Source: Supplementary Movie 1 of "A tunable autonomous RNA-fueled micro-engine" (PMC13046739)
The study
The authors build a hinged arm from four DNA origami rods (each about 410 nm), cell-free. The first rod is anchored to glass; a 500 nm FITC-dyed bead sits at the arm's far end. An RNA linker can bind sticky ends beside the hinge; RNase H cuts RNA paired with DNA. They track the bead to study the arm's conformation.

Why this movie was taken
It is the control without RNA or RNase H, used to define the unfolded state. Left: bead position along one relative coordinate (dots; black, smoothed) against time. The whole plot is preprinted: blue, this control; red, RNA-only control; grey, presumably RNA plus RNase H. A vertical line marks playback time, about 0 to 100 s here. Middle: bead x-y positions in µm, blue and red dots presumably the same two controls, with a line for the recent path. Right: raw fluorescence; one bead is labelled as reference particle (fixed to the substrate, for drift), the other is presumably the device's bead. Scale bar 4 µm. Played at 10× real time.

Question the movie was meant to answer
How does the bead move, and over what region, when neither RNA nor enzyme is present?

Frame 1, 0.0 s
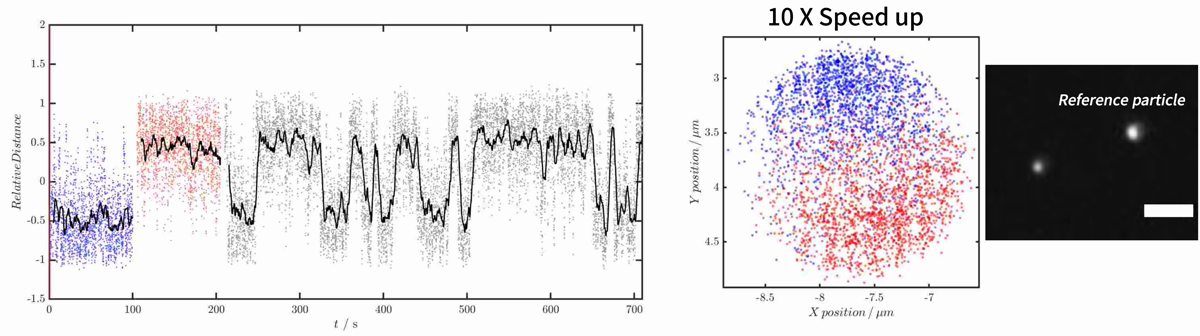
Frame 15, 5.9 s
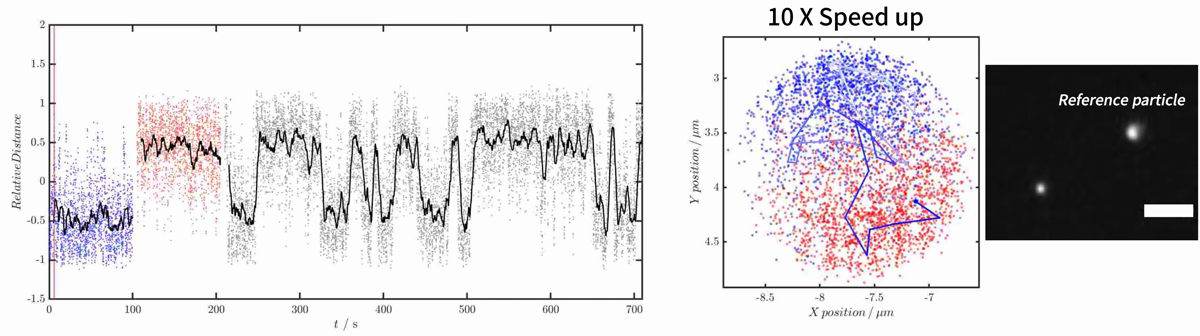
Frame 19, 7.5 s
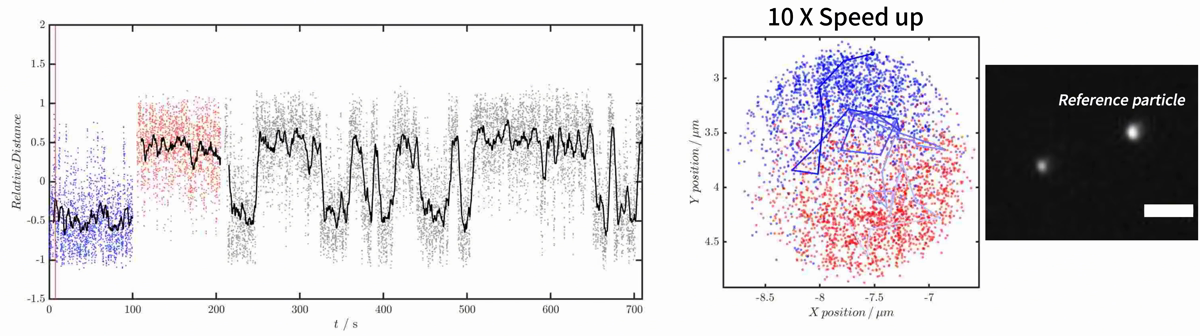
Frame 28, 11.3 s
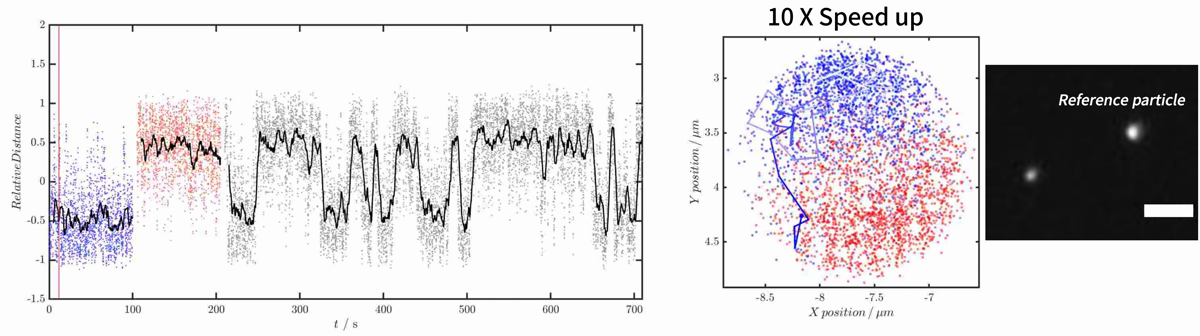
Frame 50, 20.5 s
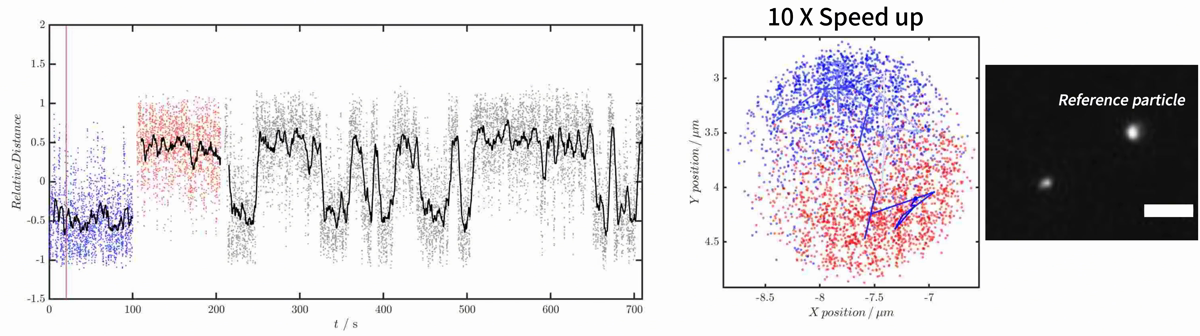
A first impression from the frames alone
The unlinked arm visits folded territory every few seconds, yet low plateaus in the grey trace last tens of seconds, so arm search is probably not what limits refolding. Seen: with no RNA the bead enters RNA-favoured territory near 5.9, 11-13, 20.5, 46, 53-54, 58-59, 63-64 and 89-91 s. Low plateaus in the grey trace last up to about 35 s (for example about 212-247 s and 443-475 s). Inference: if the arm moves similarly during those plateaus, it makes several visits that fail to link. A later step would then set the wait: RNA loading on a sticky end, both ends already occupied by separate linkers so that neither can bridge, or RNase H removing half-bound RNA before closure. The notes say visits may present sticky ends for capture, but do not use this mismatch to locate the slow step.

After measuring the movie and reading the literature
Arm swings back without locking during open pauses
In one recorded device, the loose DNA arm crossed toward the folded side without locking in all 7 open pauses checked while RNA and enzyme were present, at about the rate seen without them; the authors already explain these pauses by linker loading, double loading and enzyme clearing, and neither account is proved by the movie.

What the movies cannot show comes first: they follow a bead about a micrometre from the hinge. Whether a bead visit brings the sticky ends together, and what is bound there, is unseen. The slow step is inferred.

What is seen is real but narrow: one trace. Without RNA or enzyme, the bead crosses the midline 14 times and goes deeper 8 times in 100 s, usually for under half a second. The reader's times match, except the shallower event near 53 s. The reference bead is steady.

The reader assumed that the arm moves similarly during open pauses of the running engine. That now has a test. The grey trace is Movie 3; its open dwells last about 12-37 s. All 7 dwells examined contain a midline crossing that does not lock. Deeper visits appear in 3-4 of 7 by raw tracking and in 7 of 7 by drawn trails, at a rate not distinguishable from the control, though 5-6 events give little power. So the stated refutation, visits nearly absent in low plateaus, did not occur.

Does this remove arm search as the slow step? Only in part. The open dwell falls with RNA and with RNase H and reaches 8 s at high levels of both, which pure search would not do. But the smoothing windows differ, and a 20 s window can make true 8 s dwells look like 30 s. The authors' own closure rate, 0.2 per s, is near the visit rate, and the calculated dwell scales almost inversely with it.

The chemical explanation is the authors' own: loading, double occupancy, removal of half-bound RNA, then closure. Their constants give, in my calculation, about 15 of 25 s doubly occupied. Two results count against that emphasis. The lengthening at high RNA, which the reader named as the test, is in their simulation but not in their data. And at 5 nM RNA, where double loading should be negligible, the open dwell is still shorter with more enzyme, 188 s at 11 nM against 108 s at 80 nM, opposite to the calculation. I also could not reproduce some of their simulated values from the printed constants, perhaps my error.

Left as new is a visit count. The principle that bridging fails when each site holds its own bridge is established for LacI loops, and non-bridging RNA linkers are described on colloids.

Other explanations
1) Closure-limited refolding (bead visits are not sticky-end encounters). For: plateau near 25 s at high RNA; my refit without double occupancy (kon about 0.04 per s) has rms log error 0.54 against 0.66 for the full scheme, though neither is good and the full fit did not converge to physical values. Against: no RNase H dependence, cannot give 8 s. As sole cause 0.2; contributor 0.5.
2) Smoothing inflation of published dwells. For: in simulation true dwells of 8 and 5 s read 32 and 13 s with a 20 s window, 9.6 and 5.6 s with 2 s; Fig. 5 used 2 s, Fig. 3 20 s. So 27 against 8 s is not like for like, weakening one of my main arguments. Against: Movie 3 plateaus are visible in unsmoothed dots. Contributor 0.5; explains the plateaus 0.1.
3) Some visits in low dwells are brief real linkings. For: crossings 18-21 in 135 s against 7-10 per 100 s, not significant (p 0.08-0.57). Against: deep visits equal control. 0.25 for a few events.
4) Another RNase H effect on folding (the authors first suggest enzyme-assisted hybridisation). For: the 5 nM comparison. Untested. 0.2 as contributor.
5) Tracking, drift or focus artefact: 0.02; visits seen in raw bead, trails and dots, reference steady.

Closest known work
PMC13046739 (source, opened): same device, movies and kinetic explanation. Left as new: only the count of non-locking visits per open dwell (7 of 7) and its comparison with the control rate and kon.
PMC2682762 (opened in passages): nearest other paper. LacI looping by tethered bead; same principle that a bridge fails when each site holds its own bridging molecule; differs in being protein, equilibrium, without enzyme clearing.
PMC6517385 (opened in passages): RNA linkers and ribonuclease on DNA-coated colloids; most linkers do not bridge and cleaved remnants block bridging; bulk aggregation, not single-device dwells.
PMC10873200 (seen in search only): RNA-driven pulsing DNA-origami engine; different mechanism.

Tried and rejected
First bead tracker locked onto the 'Reference particle' label, fixed by cropping. Fraction of frames whose trail covers the folded side rejected as a rate because trails persist. Raw-to-trail regression too loose (r 0.52-0.79). My first wording that a pause 'usually contains several' deep visits was too strong: raw tracking finds none in 3-4 of 7. Model refits drifted to unphysical constants and are used only to show that the mean dwells do not pin down double occupancy. Literature searches on linker saturation and linker-mediated colloids gave only the colloid paper as a near neighbour.

